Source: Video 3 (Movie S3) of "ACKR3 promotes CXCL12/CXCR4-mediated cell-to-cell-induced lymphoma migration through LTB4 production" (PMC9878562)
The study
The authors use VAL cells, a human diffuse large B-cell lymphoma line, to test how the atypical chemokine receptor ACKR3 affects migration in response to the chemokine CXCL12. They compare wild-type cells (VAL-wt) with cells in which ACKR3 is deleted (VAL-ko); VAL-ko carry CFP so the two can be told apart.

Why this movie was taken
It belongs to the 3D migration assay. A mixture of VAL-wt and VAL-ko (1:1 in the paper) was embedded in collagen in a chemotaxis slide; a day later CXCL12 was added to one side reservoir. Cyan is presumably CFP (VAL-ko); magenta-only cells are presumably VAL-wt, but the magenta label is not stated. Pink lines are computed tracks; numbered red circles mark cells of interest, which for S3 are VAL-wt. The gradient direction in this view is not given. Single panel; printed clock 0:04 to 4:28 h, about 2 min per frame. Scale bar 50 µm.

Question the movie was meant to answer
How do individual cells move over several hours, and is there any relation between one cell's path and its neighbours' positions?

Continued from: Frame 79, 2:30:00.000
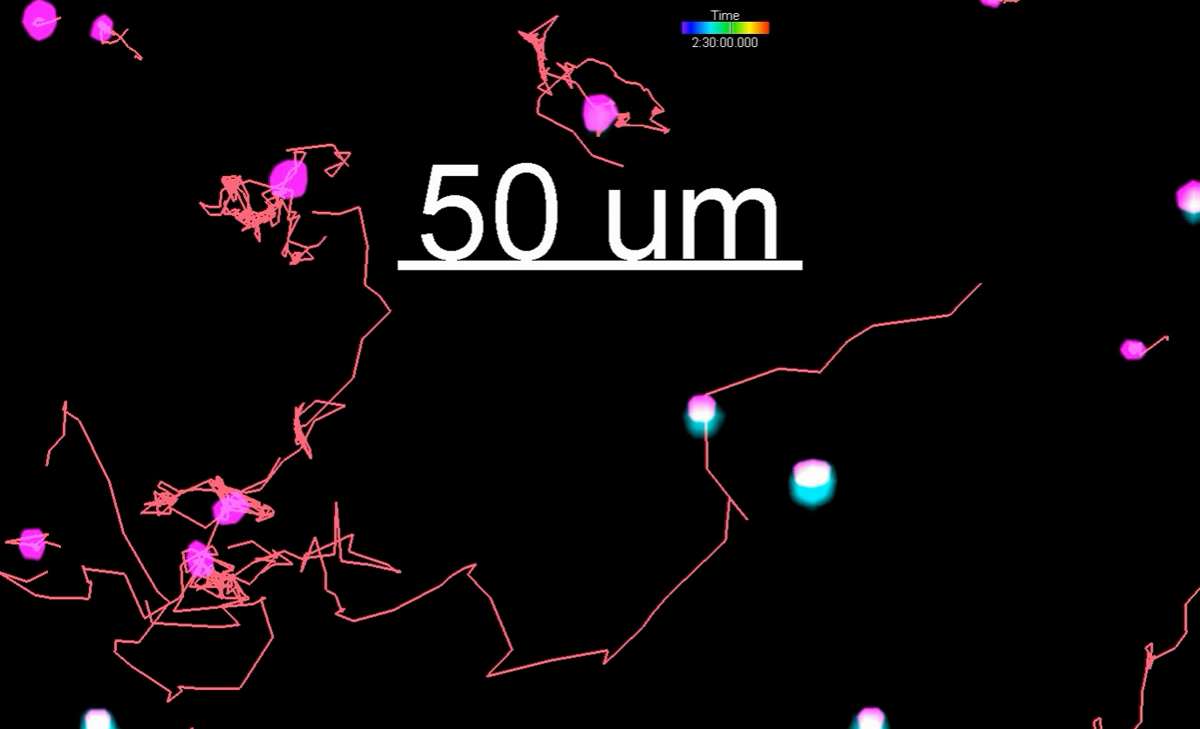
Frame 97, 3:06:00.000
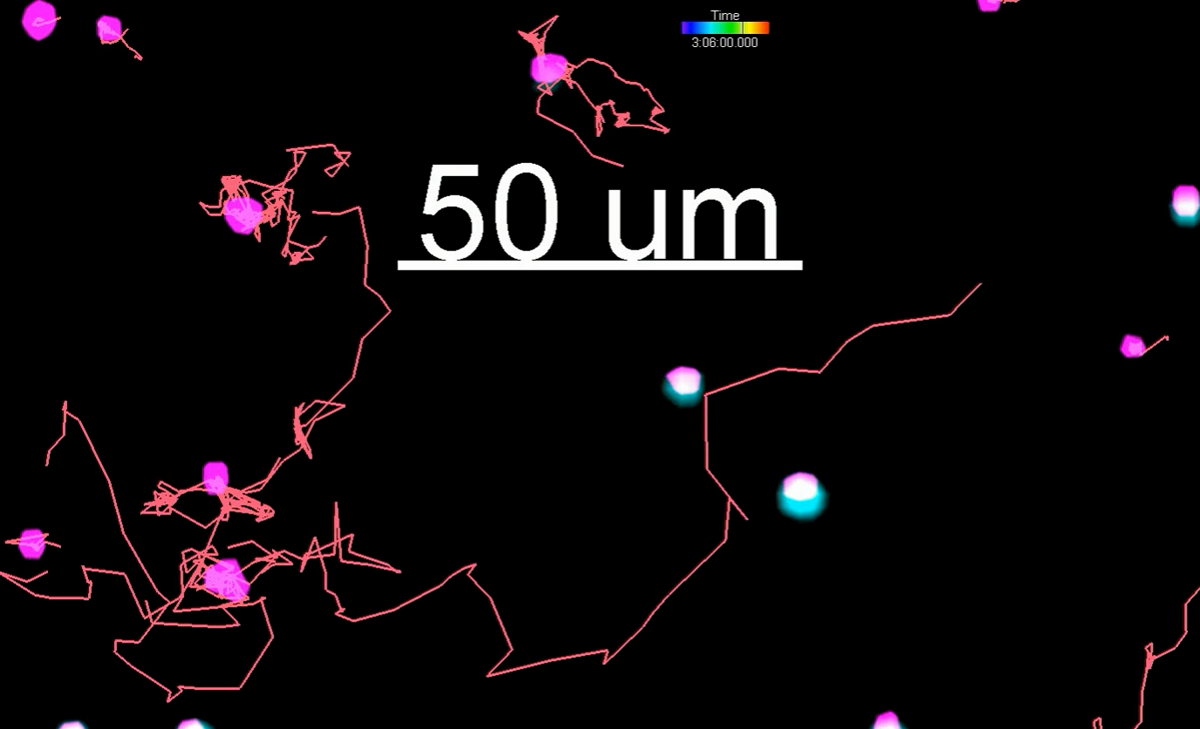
Cells 2 and 3, both presumably VAL-wt, stay in adjacent territories without becoming a stable pair. The lower cell, probably cell 3, remains within about 1 to 6 µm of the spot where cell 1 was circled at 0:28, and the upper one keeps to its side, about 5 to 9 µm away. Their gap opens from about 7 to 12 µm by 2:36, closes to 8 at 2:48, reopens to 12 at 2:54 and ends near 13 µm. Each makes excursions of 3 to 6 µm and turns back, as if leading edges form and then fail to hold. Continued residence around one site fits cells reusing a few passable openings; weak mutual attraction or a local cue is not excluded.

Other cells show similar shuttling. The upper central CFP-positive cell, presumably VAL-ko, advances about 5 µm toward its CFP-positive neighbour by 2:54, then retreats. That neighbour forms a blunt point by 2:42 but moves only about 2 µm net, so its protrusion gains little traction. Meanwhile the CFP-negative cell above the pair travels about 8 µm between 2:36 and 2:42, then slows and settles. The topmost cell jumps 9 µm between 2:48 and 2:54; a faint CFP rim leaves its genotype ambiguous.

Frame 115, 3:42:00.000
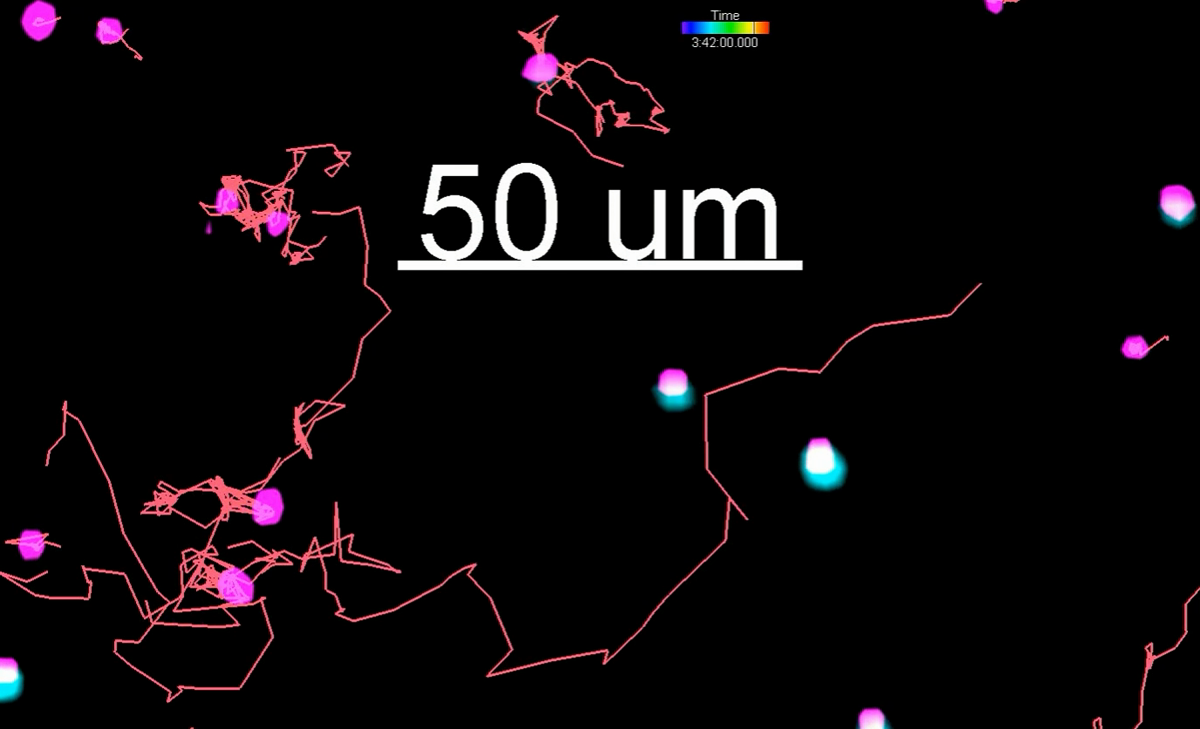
Cells 2 and 3, both presumably VAL-wt, keep meeting and parting around cell 1's former place. Their gap falls from about 13 to 7 µm by 3:12, reopens, and reaches about 6 µm at 3:24, in contact or overlapping in depth. Between 3:26 and 3:28 the lower cell jumps about 12 µm away, so the gap reaches about 19 µm by 3:30; it then returns about 11 µm by 3:36, and they end near 11 µm. Such a fast retreat and return fits repeated repolarisation along passable matrix and argues against firm adhesion; weak attraction remains possible.

The presumed VAL-wt cell above them stays put within about 1.5 µm from 2:54 to 3:36, mostly rounded, then splits by 3:38 into two bodies, each about half its size. They lie about 7 µm apart at 3:42, either side of its former position, with a tiny fragment nearby. A long rounded pause followed by an equal split makes mitosis likely; extreme constriction or apoptotic fragmentation could look similar.

The upper central CFP-positive cell, presumably VAL-ko, steps about 5 µm and returns. Its lower neighbour finally moves, mostly between 3:30 and 3:36, for 4 to 5 µm net, so it too had paused rather than lost motility.

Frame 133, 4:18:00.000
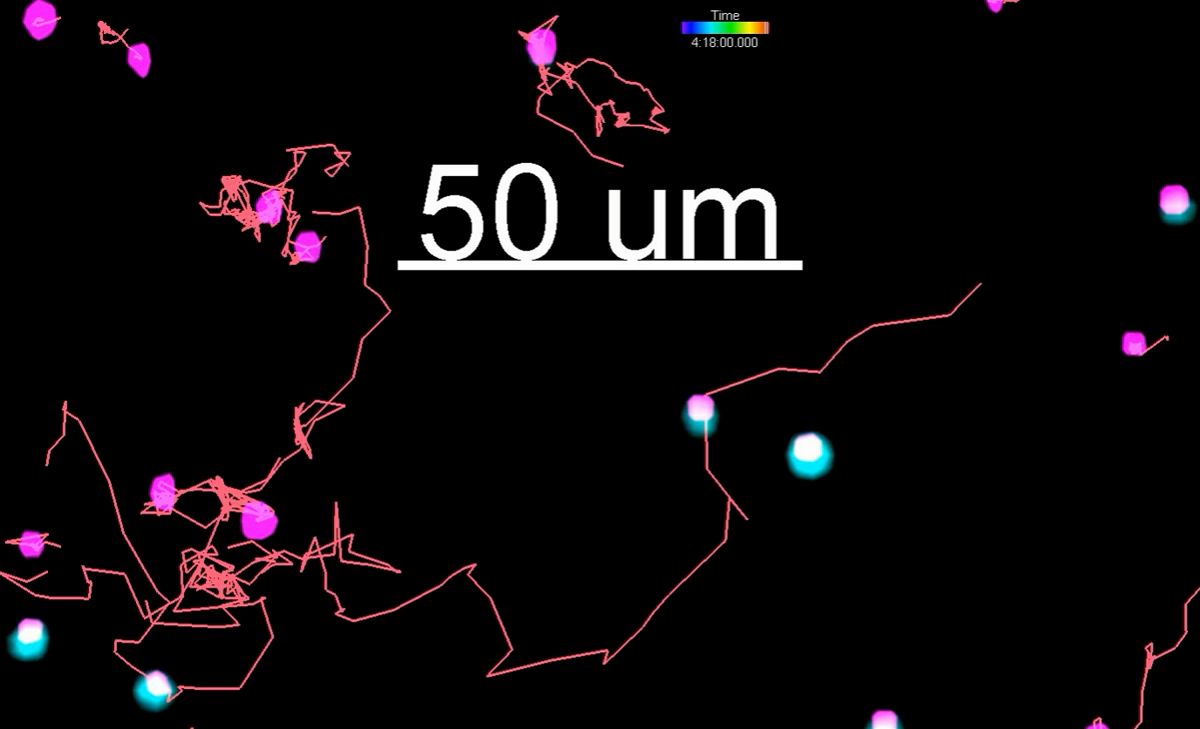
Cells 2 and 3, presumably both VAL-wt, appear to exchange matrix territory instead of pairing. The upper cell retreats leftward in steps of about 5 and 8 µm between 3:54 and 4:06. The lower cell makes a 6 µm excursion and returns, staying mostly within 7 µm of cell 1's former place until 4:06. It then leaves, travelling about 10 µm net between 4:00 and 4:12, and ends within about 2 µm of the place its neighbour had vacated. Their gap dips to about 8 µm, then widens to 12 µm. This favours re-use of a passable opening over mutual attraction, although following a soluble trace is possible and a swap of identities cannot be excluded.

The two bodies above them remain separate, each keep a little over half the undivided cell's size and move about 5 µm, while the tiny fragment disappears. This makes division more likely than apoptosis.

The upper central CFP-positive cell, presumably VAL-ko, closes from about 21 to 12 µm of its CFP-positive neighbour by 3:54 and lingers at about 10 to 13 µm until 4:12 before backing off, so transient approaches also occur without ACKR3. One more CFP-positive cell enters at the lower edge, and another at the left edge moves inward.

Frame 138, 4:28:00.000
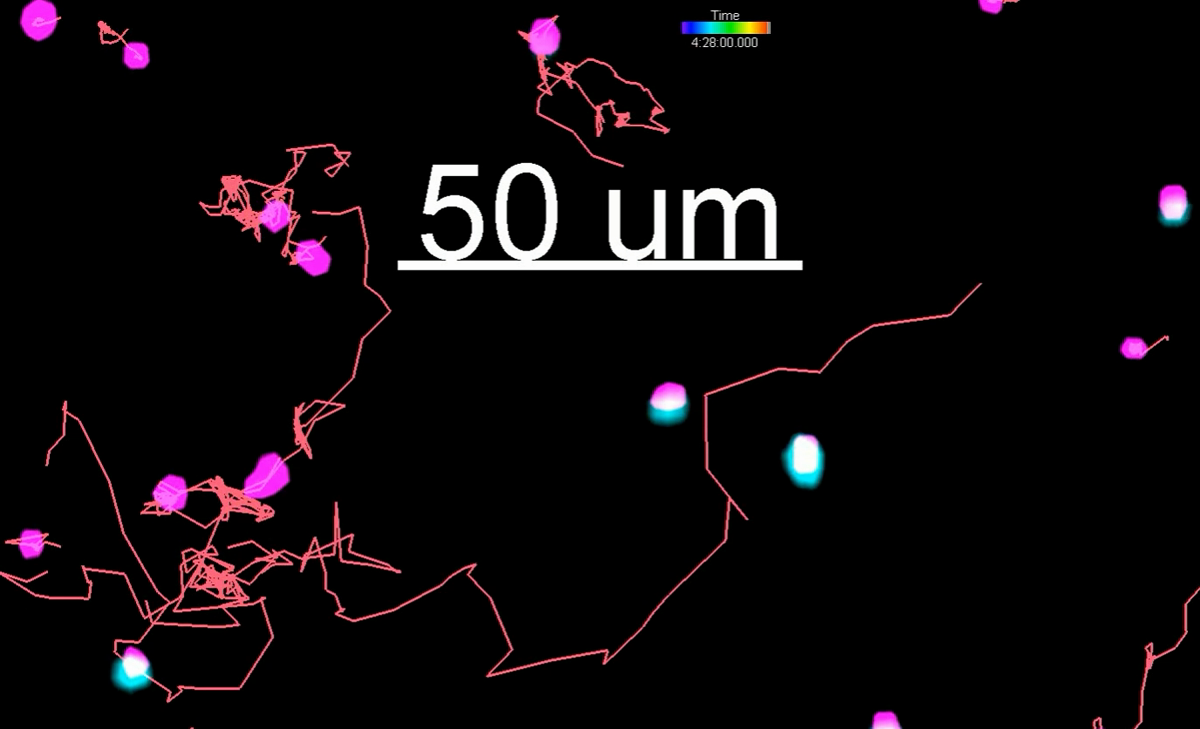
Cells 2 and 3, presumably both VAL-wt, end as they have spent the last two hours: approaching, then parting. The left-hand cell wavers by 1 to 2 µm. The right-hand cell backs off about 2 µm, moves about 6 µm toward it by 4:22, narrowing the gap to about 8 µm, then turns away. By 4:28 the gap is again about 12 µm, and the departing cell is elongated along a route already drawn. This suggests its leading edge has found a matrix opening used before, although attraction followed by repulsion is not excluded.

The two possible daughters stay separate, about 7 µm apart, supporting division. The upper central CFP-positive cell, presumably VAL-ko, pauses until 4:26, then jumps about 4 µm away from its neighbour; a lower-left CFP-positive cell leaves the field.

Across the movie, neighbours repeatedly met but formed no visibly lasting pairs. What did recur is a place: both cells still lie within about 9 to 11 µm of the spot where cell 1 was circled at 0:28, although cell 1 is long gone. That is one example in an unknown gradient, so it shows neither that cell 1 caused it nor an ACKR3 effect.

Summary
These are human B-lymphoma cells moving through a collagen mesh. Each probably extends a leading edge, contracts its actomyosin to pull the body through a gap, and repolarises when blocked. The movie shows the resulting bursts, turns and pauses; the molecules are inferred. In other work CXCL12 drives migration through CXCR4 while ACKR3 scavenges the chemokine (PMC11999697), but neither is visible here. Cell 1, presumably VAL-wt, stayed within about 9 µm of one spot from 0:24 to 0:46, looped back near it around 1:12 and probably left the field by 1:38. Cell 2 probed elsewhere, then travelled steadily from about 1:24 to 1:40 to about 8 µm from that spot and stayed beside it. Cell 3 ran from 0:26 to about 1:28 at up to about 10 µm per 2 min, hesitated, and by 2:02, some 95 µm from its start, had reached the spot itself, where it mostly stayed until 4:06. Meanwhile cells 2 and 3 repeatedly approached and parted. A third presumed VAL-wt cell probably divided between 3:36 and 3:38. CFP-positive cells, presumably VAL-ko, also paused, reversed and jumped, while several cells hardly moved throughout.

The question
Partly. The movie clearly shows how individuals move: long runs (cell 3, 0:26 to 0:54), probing in a small territory (cell 2 before 1:24), and switches between them. It also shows a relation to a neighbour's earlier position: as the authors' movie description says, cells 2 and 3 migrate to where cell 1 was located. From 2:02 to 4:06 cell 3 was within 10 µm of that spot in nearly every frame, and cell 2 averaged about 8 µm from it. Both arrived after cell 1 had gone, so contact with it was not needed. The cause is not shown: softened or opened collagen, a soluble trace, a passable pocket that holds any cell, or chance all fit a single example. Direct attraction between live neighbours is less supported: cell 3 passed a presumed VAL-ko cell at 0:42 without staying, cell 2 barely answered cell 3's approach by 1:58, and no pair lasted. Contact is uncertain in depth, identities may have swapped, and the unknown gradient prevents a test of chemotaxis.

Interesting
First, the presumed VAL-wt cell that stayed put from 2:54, mostly rounded, split by 3:38 into two bodies, each about half its size, that moved and persisted to 4:28. Division is likely (moderate to high confidence), so pauses may partly reflect cell cycle as well as chemokine response. A DNA or cell-cycle reporter, with a death dye, would test this.

Second, cell 3 re-occupied cell 1's former place, and between 4:00 and 4:12 one of the pair moved into space its neighbour had just left. Cells may reuse pores or soften local collagen (low to moderate confidence). A secreted cue is an alternative: in a T-cell line, medium from CXCL12-stimulated cells promoted chemotaxis of CXCR4-deficient cells (PMC8430269). Fibre imaging, protease inhibition and comparison with randomised tracks would help separate these.

Third, some cells stay nearly in place from 0:04 to 4:28 while others travel far, suggesting distinct motility states or trapping (moderate confidence). In other B-cell leukaemia and lymphoma lines, non-travelling but protrusive cells still wobble enough to inflate track length (PMC9763939), so the smallest steps here may be protrusion, not migration. CXCR4 and myosin reporters with matrix imaging, in many cells of each genotype, would test this.

